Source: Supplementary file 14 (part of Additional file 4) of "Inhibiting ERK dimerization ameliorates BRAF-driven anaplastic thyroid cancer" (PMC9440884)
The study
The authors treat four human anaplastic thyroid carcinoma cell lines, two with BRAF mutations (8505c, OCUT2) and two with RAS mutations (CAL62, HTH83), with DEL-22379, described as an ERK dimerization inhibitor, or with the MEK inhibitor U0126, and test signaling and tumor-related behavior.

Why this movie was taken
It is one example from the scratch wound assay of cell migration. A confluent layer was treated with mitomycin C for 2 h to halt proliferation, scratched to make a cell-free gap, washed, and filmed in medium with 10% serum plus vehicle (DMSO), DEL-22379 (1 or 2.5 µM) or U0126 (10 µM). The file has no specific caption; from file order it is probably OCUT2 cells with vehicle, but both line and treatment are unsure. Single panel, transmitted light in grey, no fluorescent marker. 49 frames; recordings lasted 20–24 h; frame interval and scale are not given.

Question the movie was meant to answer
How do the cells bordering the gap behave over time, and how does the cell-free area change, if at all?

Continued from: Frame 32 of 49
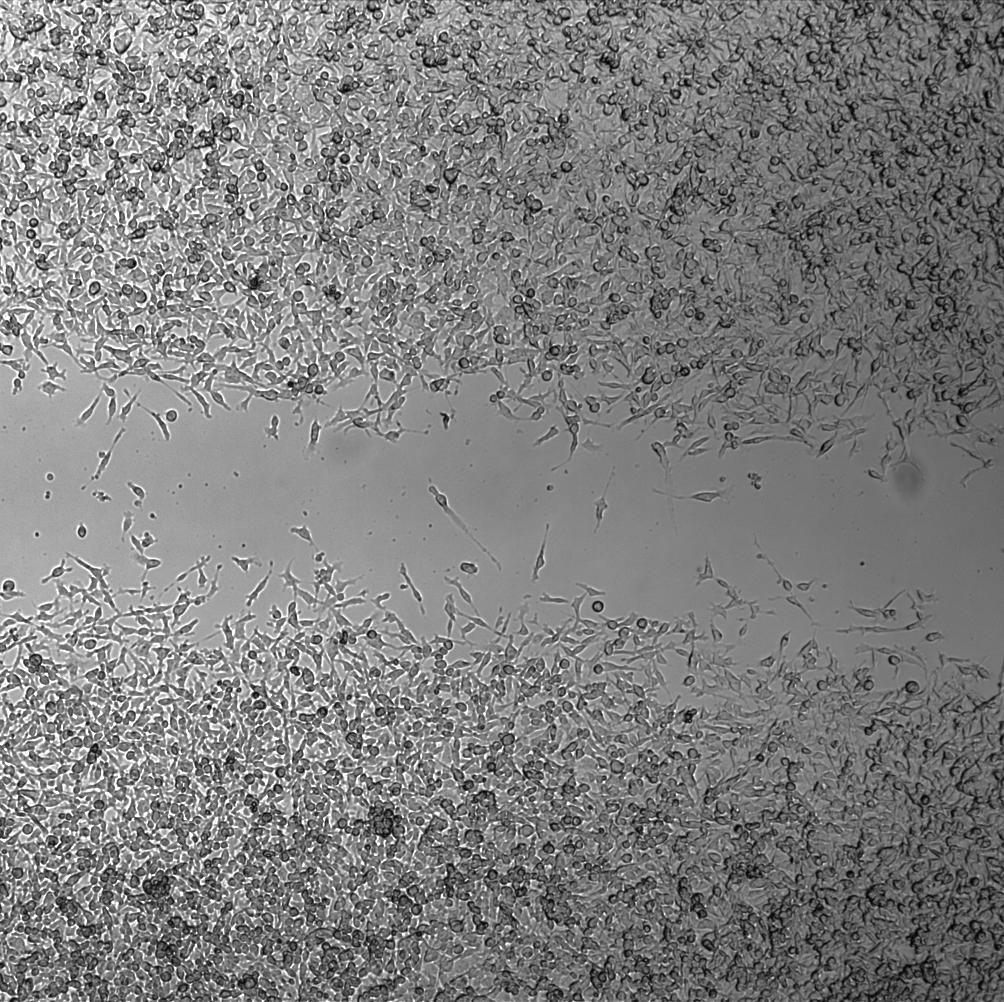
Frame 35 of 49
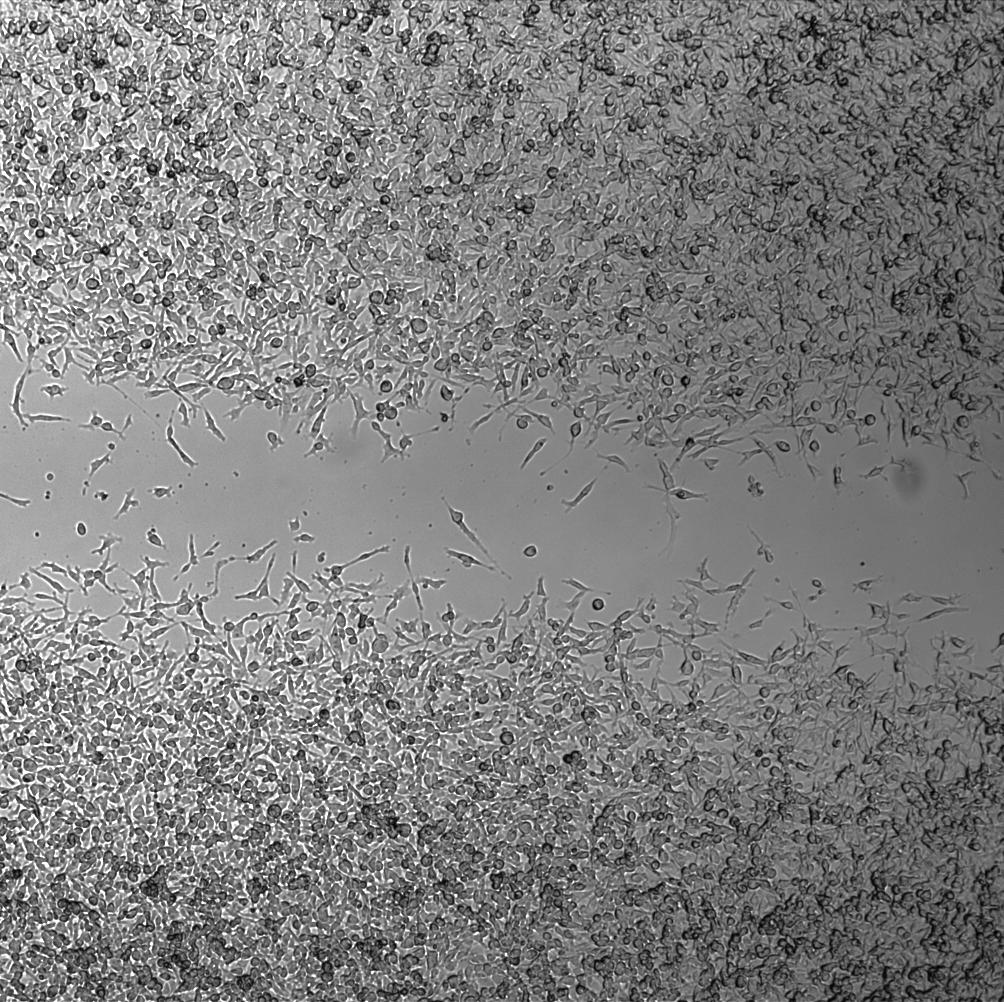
The cells of both fronts keep migrating, but the dense margins again gain little, less than a tenth of the gap, and most change comes from single cells. In the gap, a spread, pointed cell rounds up, becomes a doublet and then gives way to two small, protruding cells, in successive frames. Standing alone, it leaves little room for a chance contact, so some cells do seem to divide after mitomycin. A cell ahead of the upper front probably does the same, so proliferation adds a little to the cells occupying the gap. The sphere beside the lower front has still neither divided nor respread.

Crawling still dominates. One upper-front cell advances while a long, thin tail links it back to the margin, suggesting slow rear release. In contrast, the stranded spindle that had stretched toward the upper front pulls that process back while its body stays in place, so the extension yields no travel. The solitary mid-gap cell again brings its body closer to its leading tip and now lies near a cell from the lower front. Another spindle beside the lower front rounds up, though whether it will divide or has only stalled is not yet clear.

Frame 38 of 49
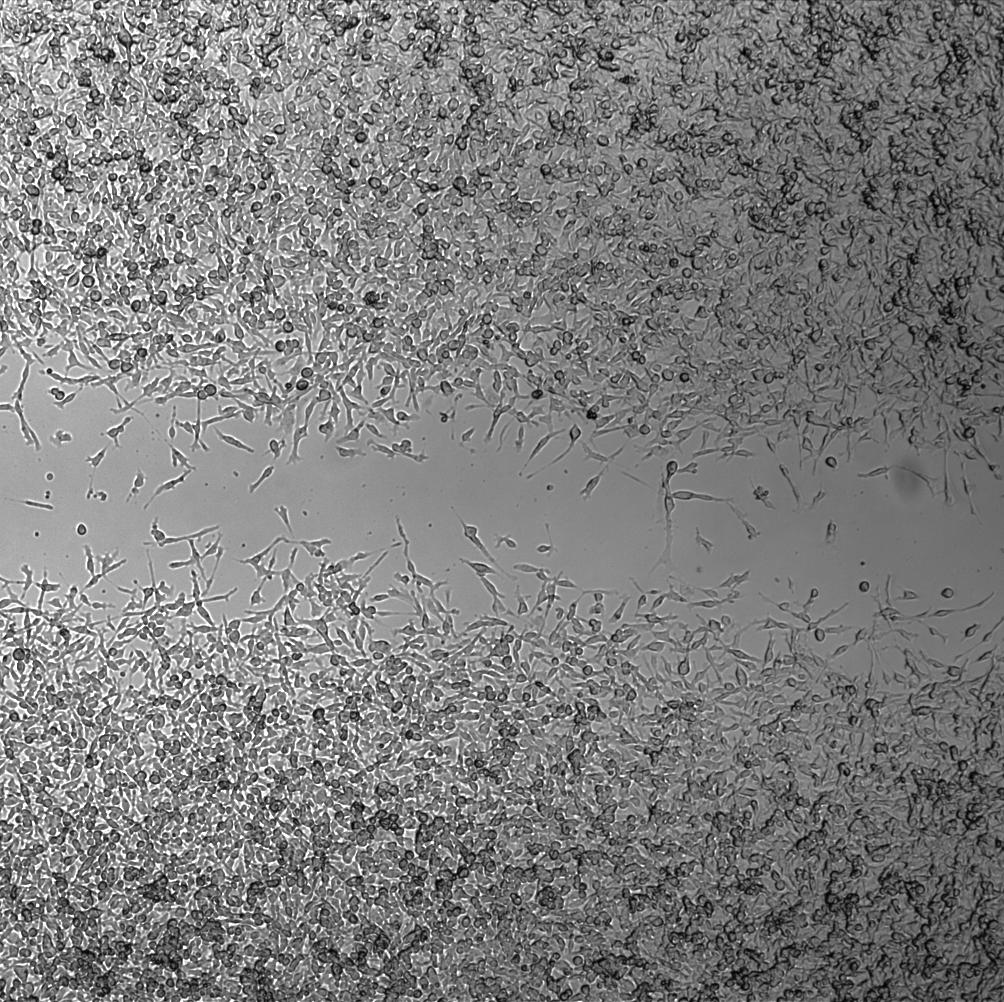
The cells of both fronts keep crawling, narrowing the gap by a tenth or more, and on one side single leaders from opposite fronts now lie only a few cell lengths apart. One upper-front cell holds a long, thin process that nearly reaches the lower-front cells. Its body slides forward along that process by about a body length, with a second cell close behind it, so here translocation keeps up with protrusion.

The rounded spindle beside the lower front, whose fate I left open, did divide: it becomes a doublet, then two small, protruding cells. The sphere that had stayed round since the frames around 29 also finally becomes a blebbing doublet and then two small cells, after about eight frames instead of the usual one or two. Mitomycin damage may prolong some mitoses, though I cannot see chromosomes. A compact cell ahead of the upper front follows the same path as far as a doublet. Other cells near the lower front have newly rounded and may or may not divide. These daughters stay near where they formed, so crawling still drives most closure.

Below the upper front, two spindles touch end to end and then separate. Such a brief contact supports weak cohesion, perhaps with contact-induced repolarisation. The solitary mid-gap cell moves only slightly.

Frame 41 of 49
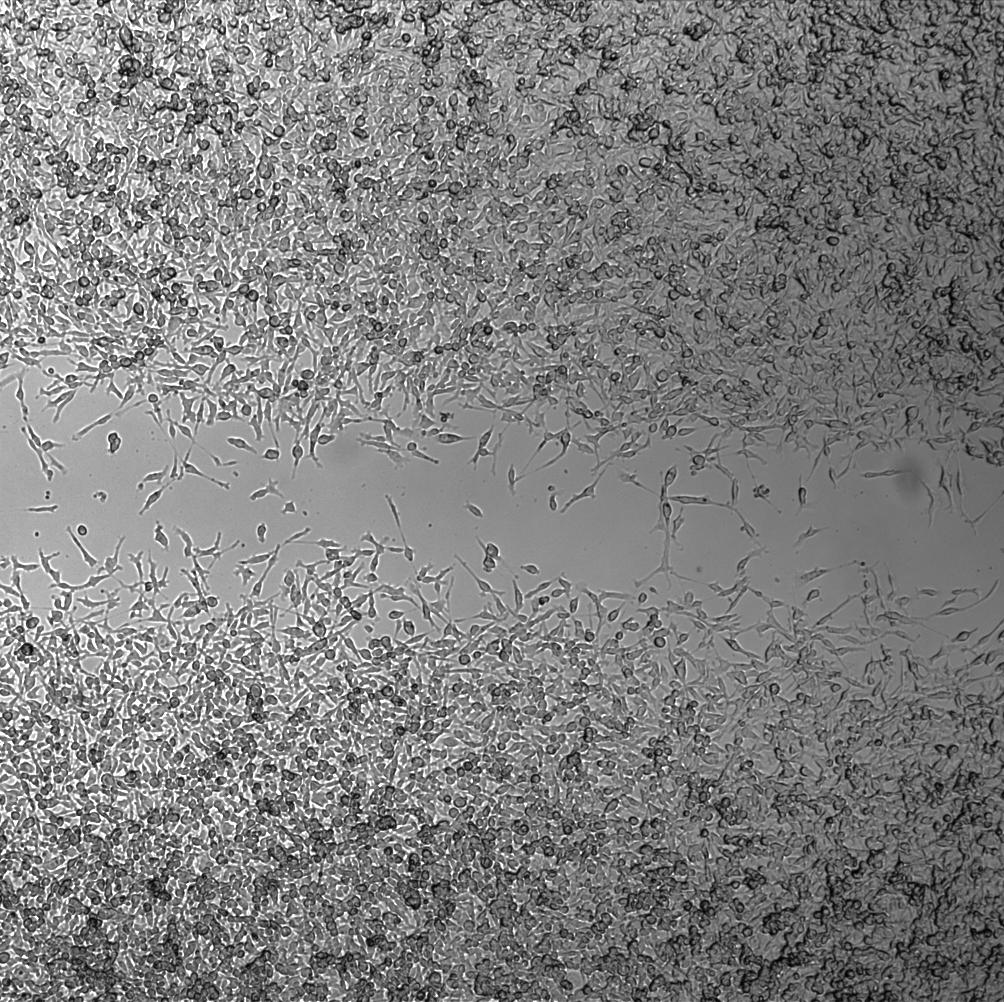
The cells of both fronts keep migrating, and at one point single leaders now nearly or actually bridge the gap, although the dense margins gain less than a tenth of its width. The long upper-front process thickens and its tip forks beside lower-front cells, while the cell body within it now hardly moves. New adhesions at the tip probably let cytoplasm fill the process before the body follows. On the other side, a spindle ahead of the upper front appears to crawl across in steady steps and end up compact beside the lower front, though a neighbouring cell makes its identity uncertain.

The solitary mid-gap cell meets the lower front at last. It withdraws its long leading process, becomes compact and comes to rest against a lower-front leader that has also compacted. The two look like a dividing doublet, but they arrived separately.

Of the rounded cells left open near the lower front, two have given way to spread cells; division or simple respreading would fit. The upper-front doublet probably yields two protruding cells. A previously spread cell ahead of the upper front rounds up, so shape cycling continues alongside crawling.

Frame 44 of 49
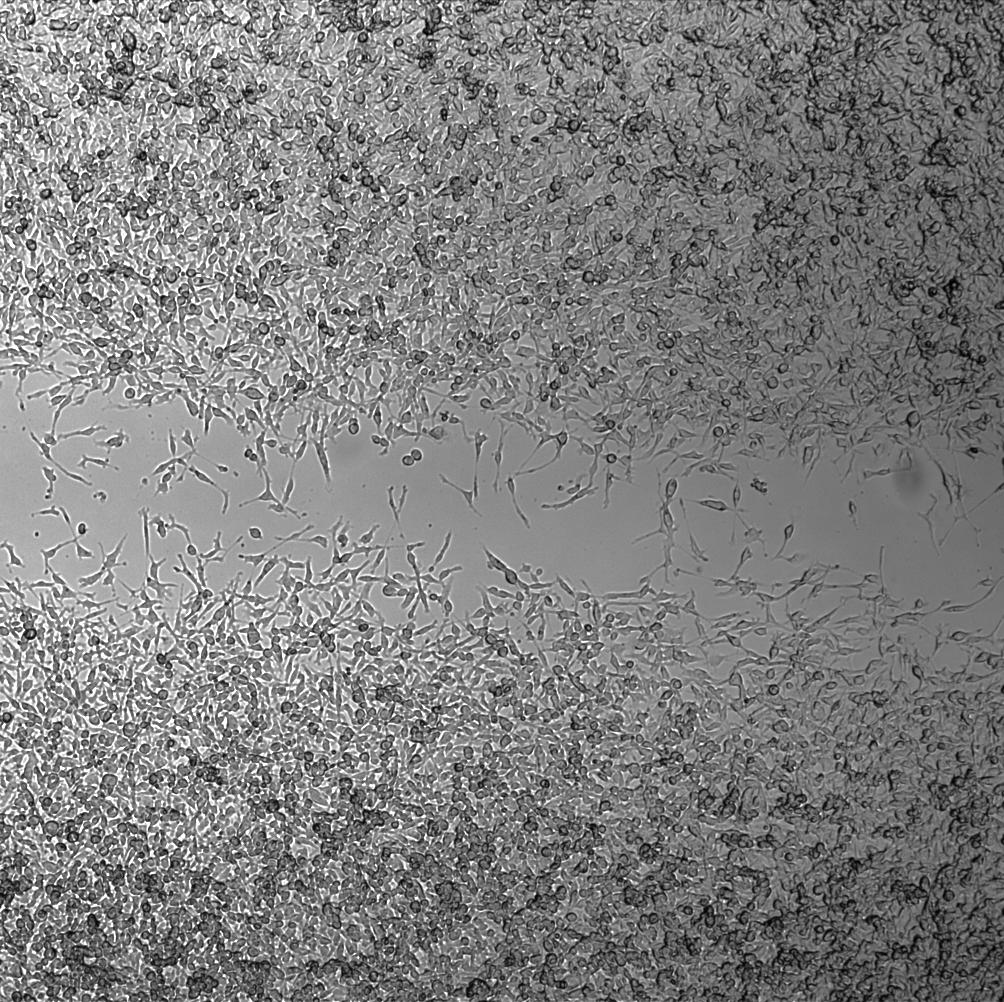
The cells of both fronts keep crawling, but single cells again do most of the work: the dense margins gain well under a tenth of the gap, while more leaders from opposite sides come within a few cell lengths. One lower-front cell extends a long, straight process into free space, reaching a little farther in each frame, as expected from sustained actin assembly with adhesion at the tip. A spindle ahead of the same front forks its leading end while a thin thread trails toward its neighbours, so it must again choose between competing protrusions. The long cell that nearly spans the gap stays stretched and moves little, perhaps held by adhesions at both ends.

A rounded cell ahead of the upper front gives way to spread cells, and a new pair of round cells appears nearby, probably another division. The former mid-gap cell and the lower-front leader stay in contact; one rounds while the other keeps protruding, and both then stretch into a single lobed spindle shape. Contacts here can therefore last several frames rather than always breaking at once.

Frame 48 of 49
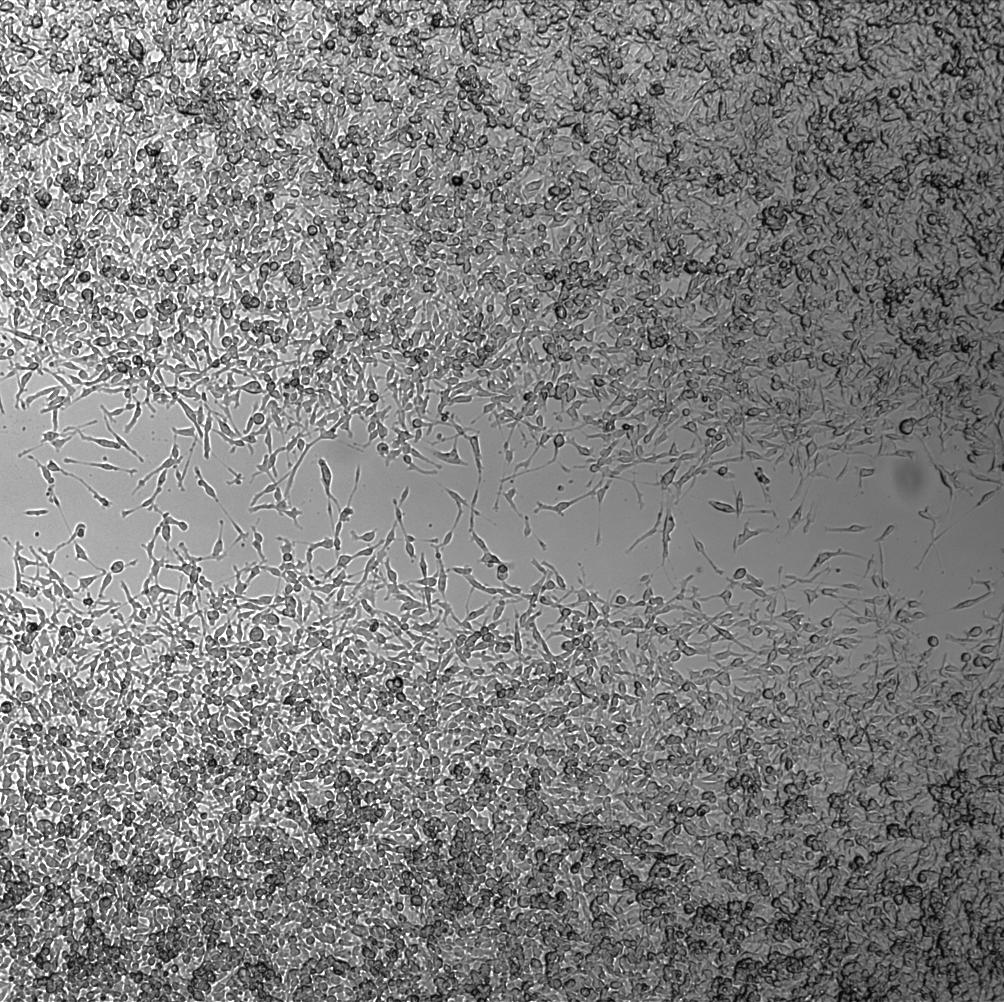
The cells of both fronts are still migrating near the end of the recording. The dense margins gain about another sixth of the remaining gap, so they have not stalled, and leaders from opposite sides now meet more often. On the half of the wound where leaders are most numerous, elongated upper-front cells reach lower-front cells through slender processes and form loose bridges, while wide cell-free stretches remain elsewhere. Closure therefore ends up patchy and incomplete, as expected when weakly cohesive cells crawl individually.

A rounded cell ahead of the lower front becomes a doublet, then two protruding cells, again indicating division despite mitomycin. In the touching pair beside the lower front, one cell rounds into a dark sphere for a few frames and then looks two-lobed, while its partner stays spread and meets the tip of an upper-front process. Contraction or the start of division would fit the rounding.

Overall, the dense fronts have filled roughly 70-75% of the original gap. Motility is sustained, but without matched controls this movie cannot reveal the treatment or prove that ERK drives it.

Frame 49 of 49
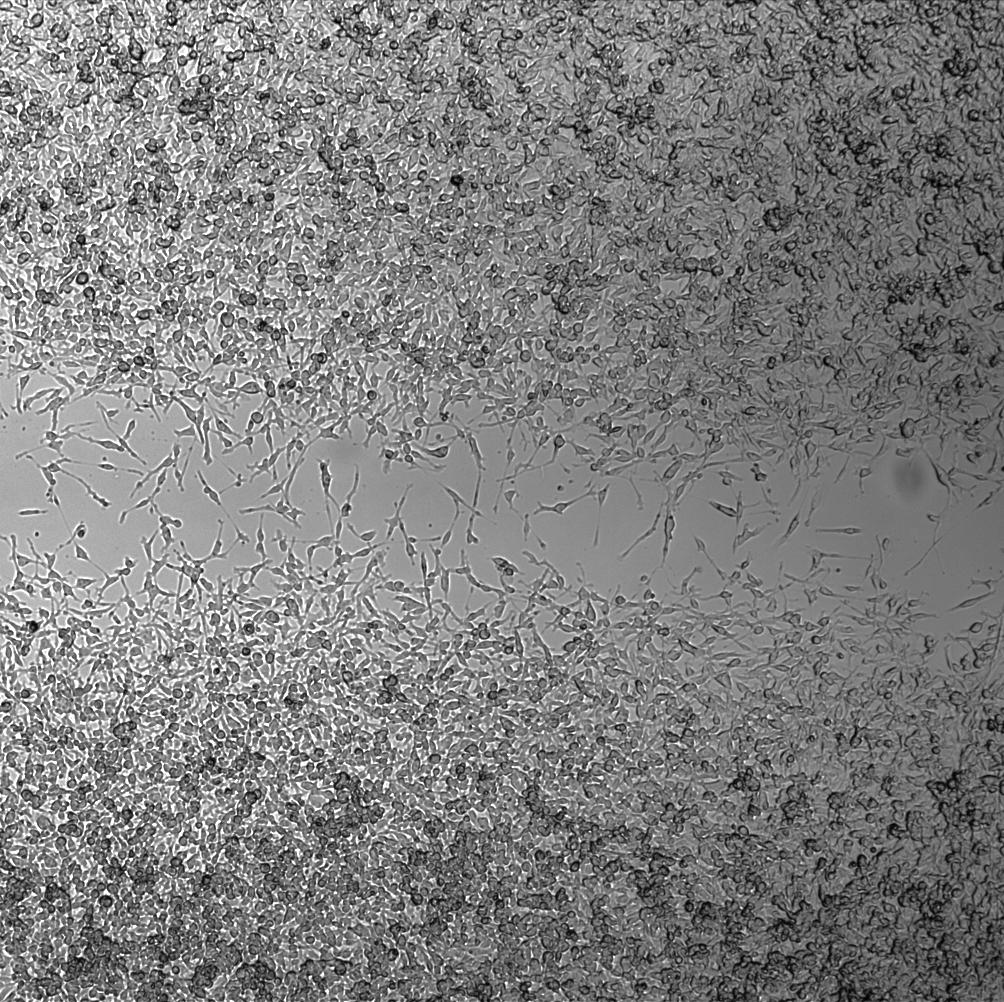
The cells at the wound are still remodelling their contacts, and one of the loose bridges across the gap comes apart in this single step. The long upper-front process that had reached the paired cells beside the lower front now ends well short of them in a small swelling. Its tip adhesions probably let go and contraction drew it back, though tension on a thin strand could also have broken it. The pair stays behind, separate from the process, as a pointed cell with a rounded one against it, so the contact these two cells made near the lower front outlasts the bridge.

Meeting across the gap therefore does not yet mean stable closure, consistent with weak cohesion. Other bridges persist, and a few solitary spindles lengthen slightly, but the dense margins show no clear advance over so short an interval. The recording ends with the wound incompletely closed and its cells still motile, in an individual, intermittent and reversible way.

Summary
These anaplastic thyroid carcinoma cells respond to lost neighbours by crawling into free space, probably through actin-driven protrusion, new adhesion and myosin-driven retraction. If 49 frames span 20–24 h, each interval is about 25–30 min. At frame 1 the margins are compact. By frame 7 (2.5–3 h) border cells are elongated or fan-shaped and some lead alone. By frame 16 (6–7.5 h) the gap between dense fronts has lost about a third of its width, and by frame 32 (13–15.5 h) a little over half. The fronts close fastest at first, slow to about half that speed by frames 11–16, then keep a roughly steady average pace to the end, while single spindles reach ahead of them. Extension often outruns the cell body, which then catches up or is pulled back. Opposing leaders first nearly meet around frame 41 (17–20 h) and form loose bridges by frame 48; one breaks at frame 49. Some cells also appear to divide, perhaps from frames 9–11 and clearly from frames 21–23. Closure ends incomplete, at roughly 70–75% between dense fronts.

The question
The movie answers the behavioural question clearly: border cells polarise, leave the margin and migrate mostly as loosely connected individuals, with frequent pauses, retractions and mostly brief contacts. Both fronts advance, and the cell-free area shrinks without closing. Frames 1, 16, 32 and 49 show the narrowing; frames 25 and 49 show retraction; frames 41 and 48 show leaders meeting. My percentages are the distance between dense fronts and shift by several points with where the edge is drawn; they understate filling because cells also occupy the space between. Apparent divisions mean closure does not report migration alone. Three neighbouring videos of the set, probably the same line under other treatments, close at least as far, so closure here cannot identify the treatment. With one unlabelled video each, they cannot show ERK's role either.

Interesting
First, cells round up, become doublets and respread as two after mitomycin (frames 21–23, 29–31, 33–35, 35–37 and 44–48). Most take one or two frames, but one stays round for about eight (frames 29–36) before yielding two cells. Some probably escape the block, perhaps by entering mitosis from G2 or repairing crosslinks, and damage may prolong some mitoses. I am fairly confident they divide, but not why. Nuclear H2B and FUCCI imaging, with EdU and a mitomycin dose series, would test this.

Second, the layer far behind the fronts looks steadily darker and more crowded from the first frames onward, with dark clumps later; only the strip next to each front loosens. Residual proliferation, piling up or detachment could explain it; my confidence is moderate, since focus could exaggerate it. Nuclear counts, confocal stacks and viability dyes would separate these.

Third, leading processes often lengthen while the body stalls, then the body catches up or the process retracts. Rear release may limit speed. The pattern is clear, the mechanism a guess. Paxillin and LifeAct imaging, with graded ROCK or FAK inhibition, could test it.

